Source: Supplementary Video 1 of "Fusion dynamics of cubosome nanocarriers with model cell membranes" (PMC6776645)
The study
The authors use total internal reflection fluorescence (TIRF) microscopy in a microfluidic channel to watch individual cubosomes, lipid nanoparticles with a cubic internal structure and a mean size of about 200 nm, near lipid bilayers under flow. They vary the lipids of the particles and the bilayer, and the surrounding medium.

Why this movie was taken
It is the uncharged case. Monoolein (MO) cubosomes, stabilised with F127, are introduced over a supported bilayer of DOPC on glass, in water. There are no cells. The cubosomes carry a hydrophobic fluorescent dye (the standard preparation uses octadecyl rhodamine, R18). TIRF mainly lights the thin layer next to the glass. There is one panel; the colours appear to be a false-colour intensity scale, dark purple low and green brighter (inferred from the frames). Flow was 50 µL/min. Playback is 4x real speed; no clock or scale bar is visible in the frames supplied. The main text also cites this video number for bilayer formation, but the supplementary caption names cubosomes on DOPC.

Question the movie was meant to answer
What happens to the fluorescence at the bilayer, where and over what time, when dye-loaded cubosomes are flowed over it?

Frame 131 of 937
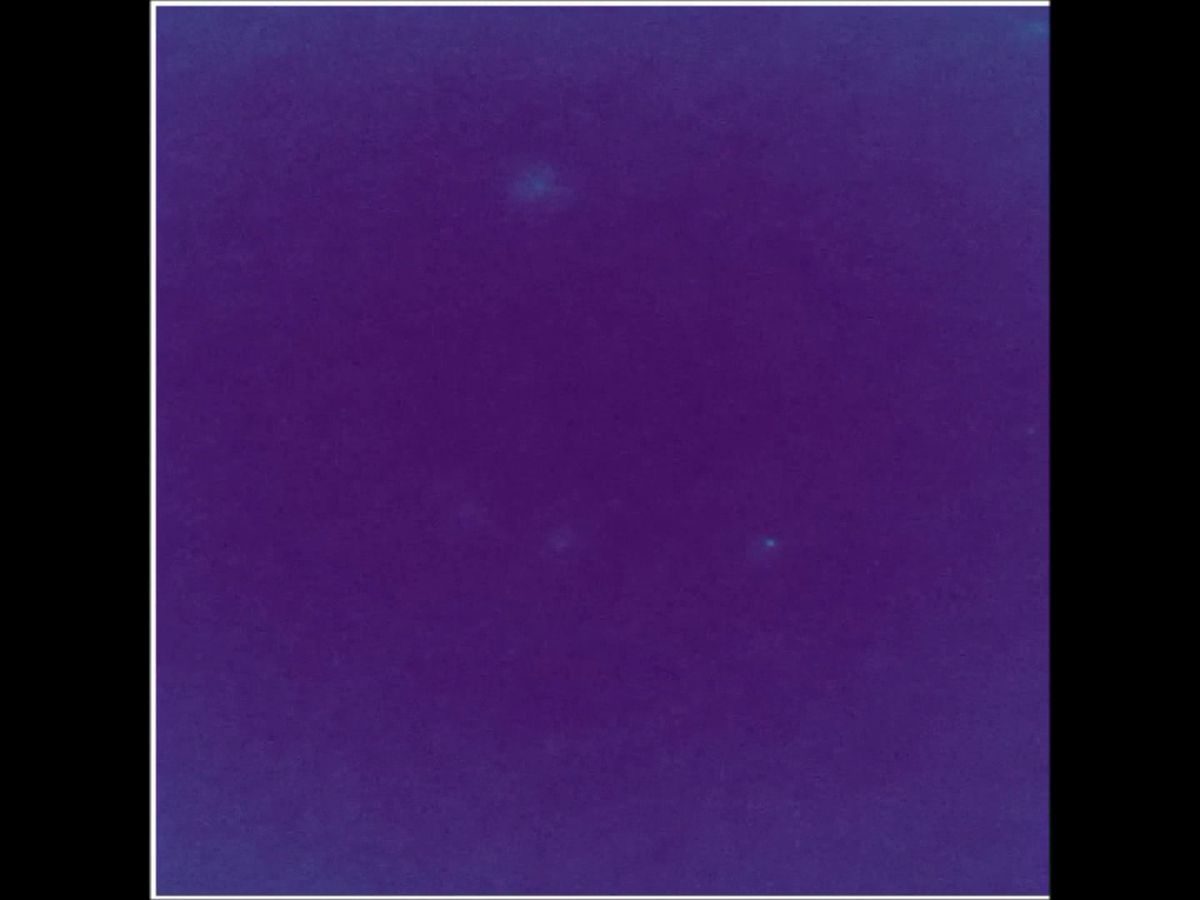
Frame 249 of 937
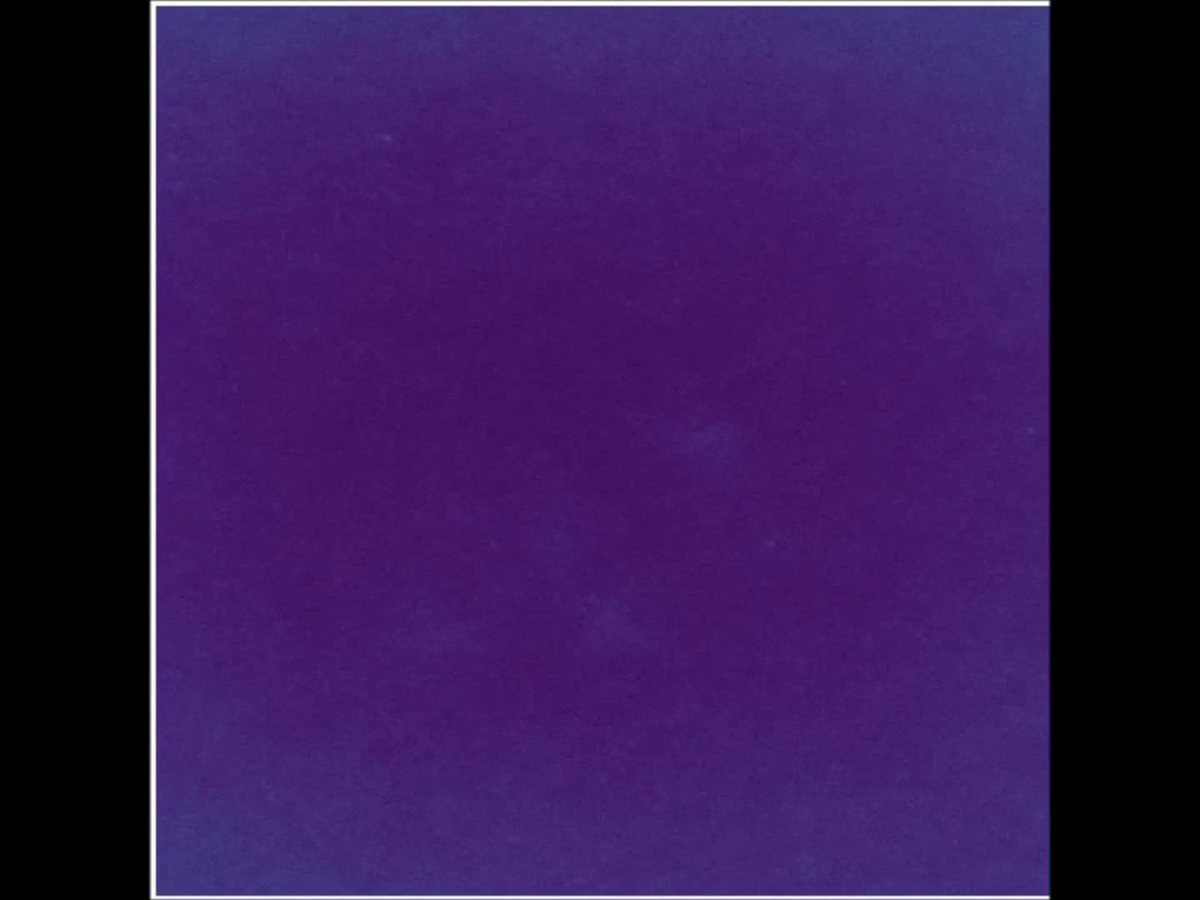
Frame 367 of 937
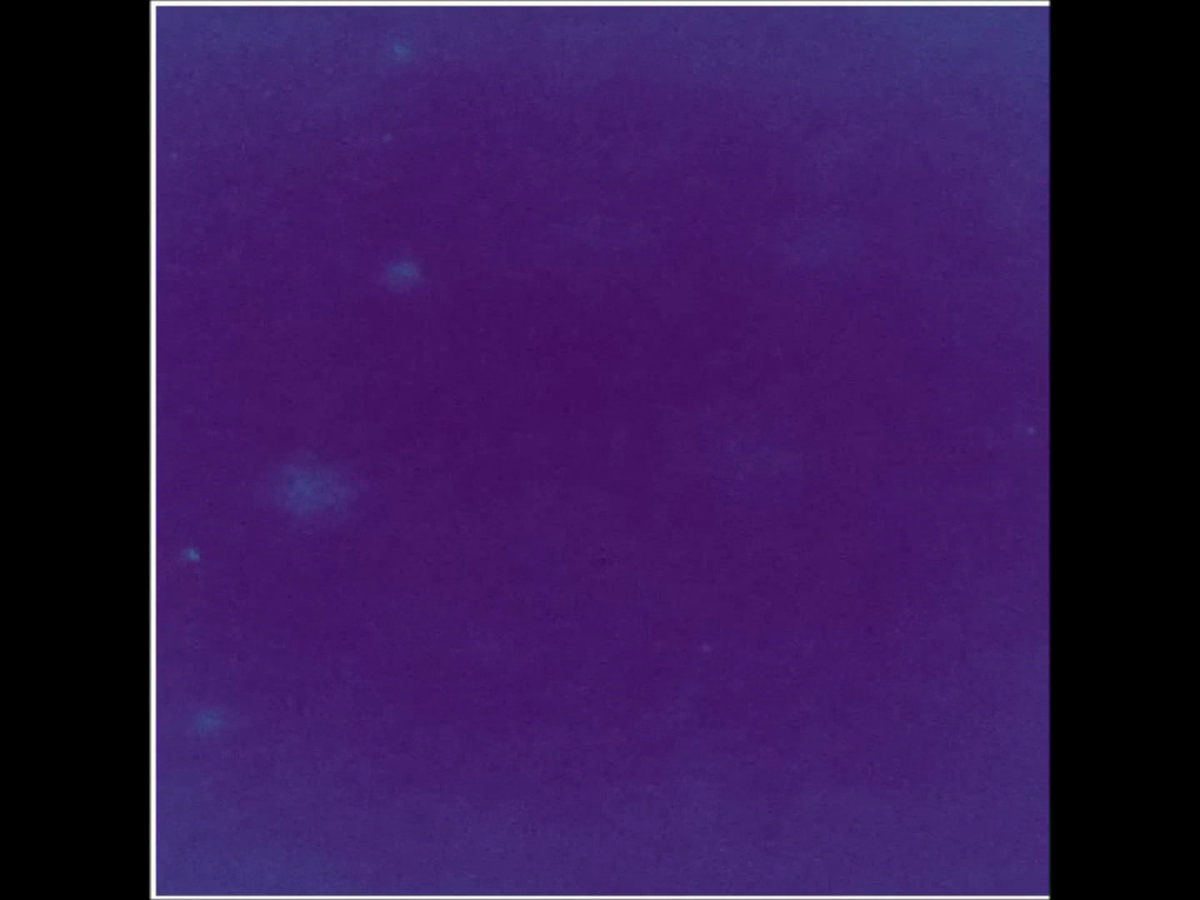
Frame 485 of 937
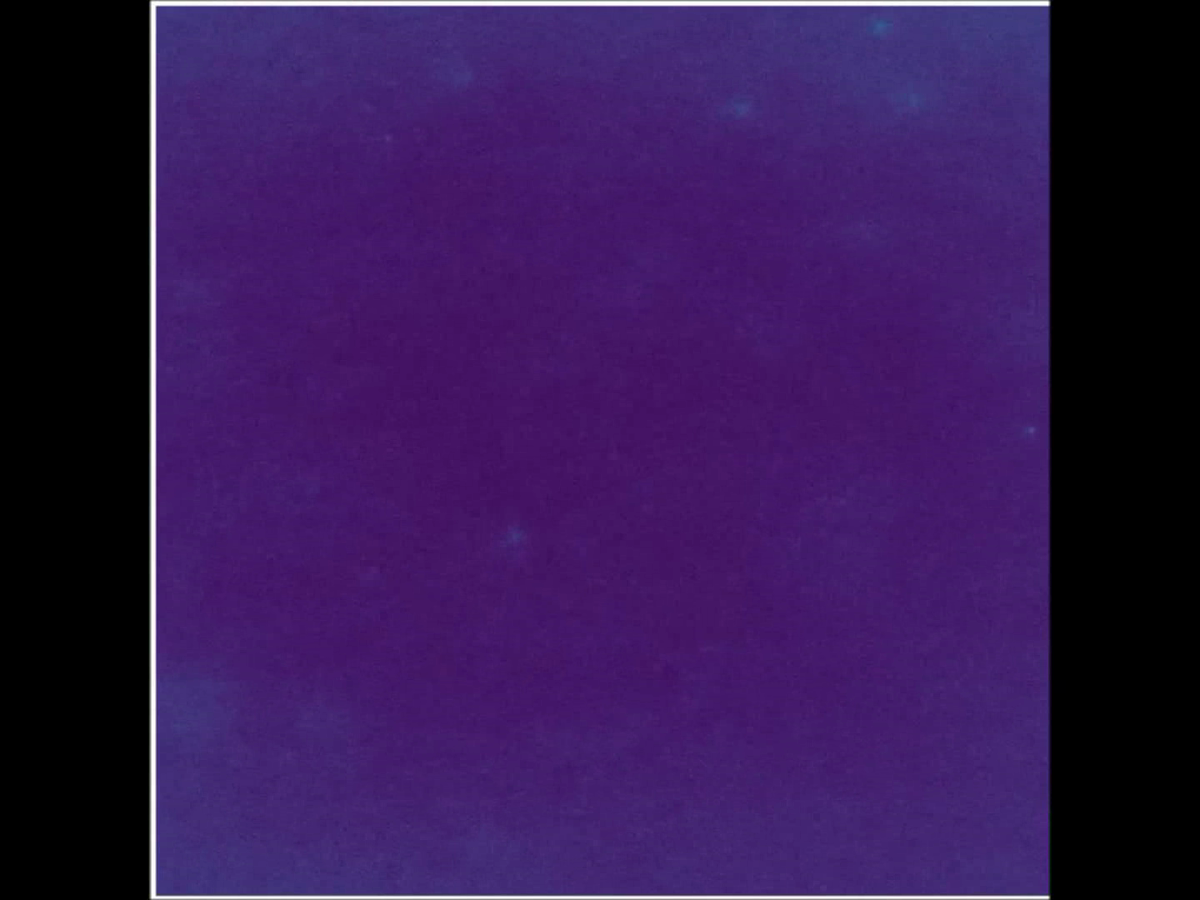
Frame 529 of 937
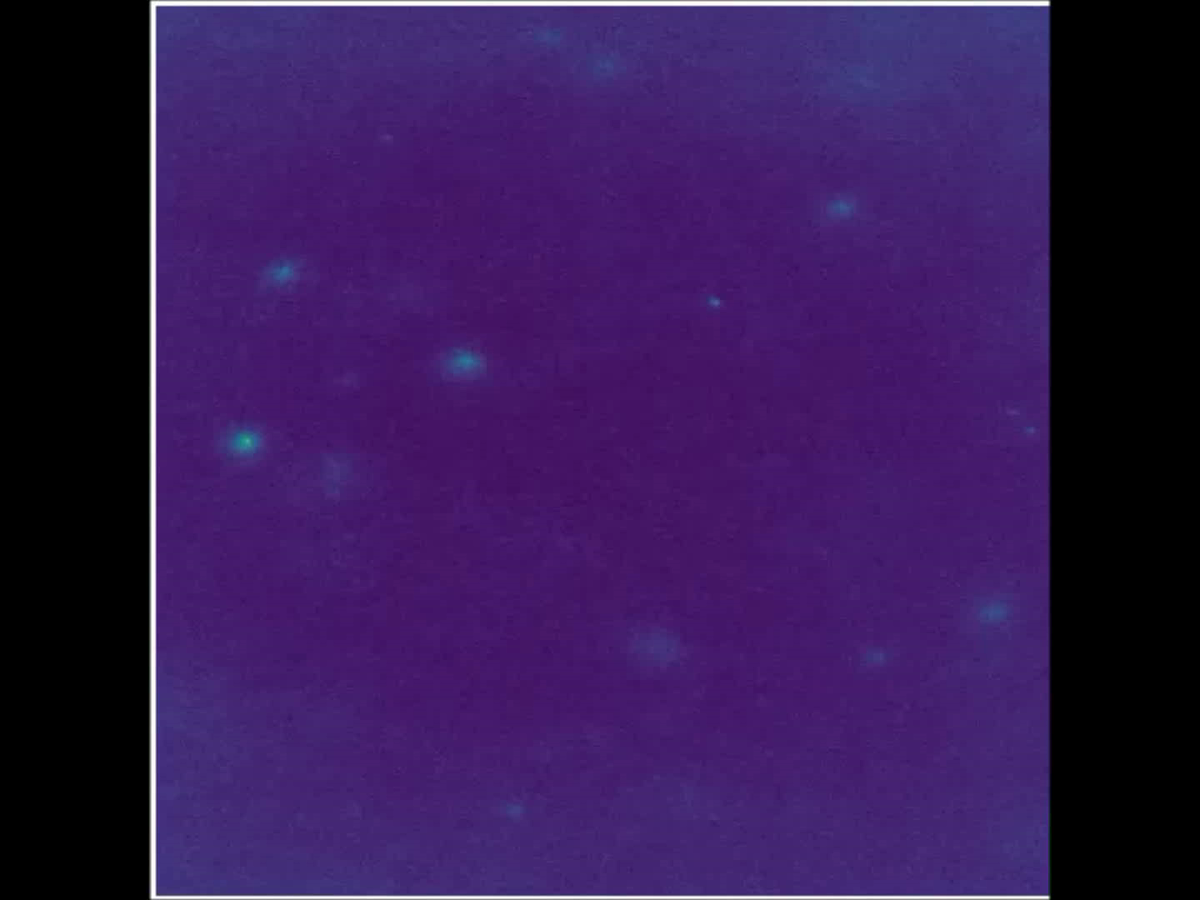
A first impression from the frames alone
Docked cubosomes seem to burst soon after arrival or not at all. Seen: releases usually follow a brief or undetected compact stage, whereas particles that hold one site for a long time dim or vanish without a pool. A particle right of centre left its site before a release opened there (541–555). Inference: docking is not one waiting state with a constant chance of release. There may be two kinds of contact, or a contact that ages into a non-fusing state, for example through F127 rearranging, a bilayer defect or bare glass gripping the particle, or a monoolein–DOPC contact that seals. One preparation on one bilayer gives both fates, which an average over particles would hide.

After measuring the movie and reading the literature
Cubosomes fuse on contact or stay stuck
In one movie of fatty nanoparticles landing on an uncharged membrane, most of the counted landings (162 of about 180) spilled dye into it almost at once, while 18 hand-picked ones stuck to one spot and faded or left with no clear burst, and the film cannot say why.

Three things could not be tested: whether the split repeats (one movie of this case), how fast the dye bleaches (no usable pool), and any cause, since F127, defects and particle structure were not measured.

Dye-loaded cubosomes drift near the bilayer, touch it, and most burst into a spreading pool. Of 165 scored bursts, 129 had no stationary spot in an earlier sampled frame and 33 had one for 2-6 frames. Three scored longer, and each is doubtful. At least three scored bursts are only bright arrivals.

Against these stand 18 hand-picked held spots, still for 16-292 frames, about 1,100-1,200 frames in total. None burst unambiguously; two may have. Even counting both, bursting is far rarer during a hold than at first contact. The split is therefore real for these counts. Two corrections apply. The first anchored particle leaks slowly into a faint halo, so it is not without a pool. The right-of-centre particle held for 32 frames and left; a pool then opened about 2 px from the same site, perhaps by the same particle returning.

What separates the groups is unknown. Held spots are no dimmer than burst precursors (23 versus 14.7), though precursors may float higher and look dimmer. Pools opened at or near 4 of 18 held sites, which argues against a permanently inert patch. But the held share falls with time, from 2 of 3 to 2 of 58, as expected if a few sticky sites fill or heal. This counts against my preferred reading, that particles or first contacts differ, which I put at about 45%. Unequal fading (half-times 4-96 frames) argues against bleaching alone. Saturation by monoolein is disfavoured, since holds precede the first clear burst. Ageing of the contact gives the same dwell curve and cannot be separated here.

The paper shows the pieces as examples: release from DOPC and later fusion, a jump before fusion, a 20 s hold then fusion in a DOPS domain, stationary non-fusing cubosomes with albumin and late longevity. Its fusion-time plots time the decay of fusing events. Figs 4, 7 and SI Figs 9-12 were not opened as images. Prompt fusion beside a lasting docked fraction is known for SNARE vesicles (23 of 62 fuse, about half within 20 ms) and lipid nanoparticles (about 40% never fuse). What is left as new is the count for this uncharged, protein-free case: a new case of a known kind.

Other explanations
1) Bilayer patch differs (defect or bare glass), about 25%. For: the first two arrivals (f41, f77) are held and the held share falls with time, as if few sticky sites fill first. Against: pools opened at or near 4 of 18 held sites: after the hold at (150,282) and (200,209, at f811), during it at (347,245), before it at (243,246). Nanometre defects, or healing over time, stay possible.
2) Contact ageing into a non-fusing state, about 10%. For: no clear burst after long holds. Against: two classes set at landing give the same curve; right of centre may be hold, detachment, then burst; the paper shows hold then fusion.
3) Held spots fuse slowly with an undetected pool, about 35% as a contributor (overlaps others). For: f41 halo, 1 of 18 clear. Against: in most held spots the ring falls with the core.
4) Bleaching or inert dye aggregates, about 15%. For: fading without a pool, no bleaching control, and a static edge spot (215,440) of unknown nature that never fades. Against: unequal fading rates.
5) Bilayer saturation by MO, the paper's reason for late longevity: disfavoured, as holds start before the first clear burst at f115 and their share falls later.

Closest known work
Nearest: PMC6776645 (source, opened). Same system; hold, release, jump, delayed fusion and stationary non-fusing (with BSA) appear as single examples. Left as new: counts of prompt versus held fates in one protein-free, uncharged movie.
PMC5695160 (opened, passages): SNARE vesicles on supported bilayer by TIRF; 23 of 62 docked vesicles fuse, about half of fusions within 20 ms. Same fuse-promptly-or-stay pattern; differs in having fusion proteins.
PMC11363135 (opened, passages): tethered lipid nanoparticles on anionic bilayer; about 40% of the most fusogenic type never fuse, with heterogeneity within a population. Differs: pH trigger, waits of at least 5-10 s.
PMC12590531 (opened, passages): cubosomes with cells; no docked-dwell analysis in the passages read.
PMC6349546 (search abstract only): vesicles that dock and wait before fusing, with a synaptotagmin clamp.

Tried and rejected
Partial burst on arrival then hold (f565, f567): rejected, the ring came from a bright mobile particle and no pool stayed. Held particles dimmer: suggested by pool light, not supported after the 5-fold brightening was measured, but not excluded because precursors may be higher in the TIRF field. Isolated-pool bleaching control: 0 usable events. Halo of held versus mobile particles: no significant difference, only 6 mobile profiles. Negative-peak control at threshold 2 was noisy (1,562 peaks, including real fading); no such control was run at 6. Playback clock unknown, so no seconds are given.

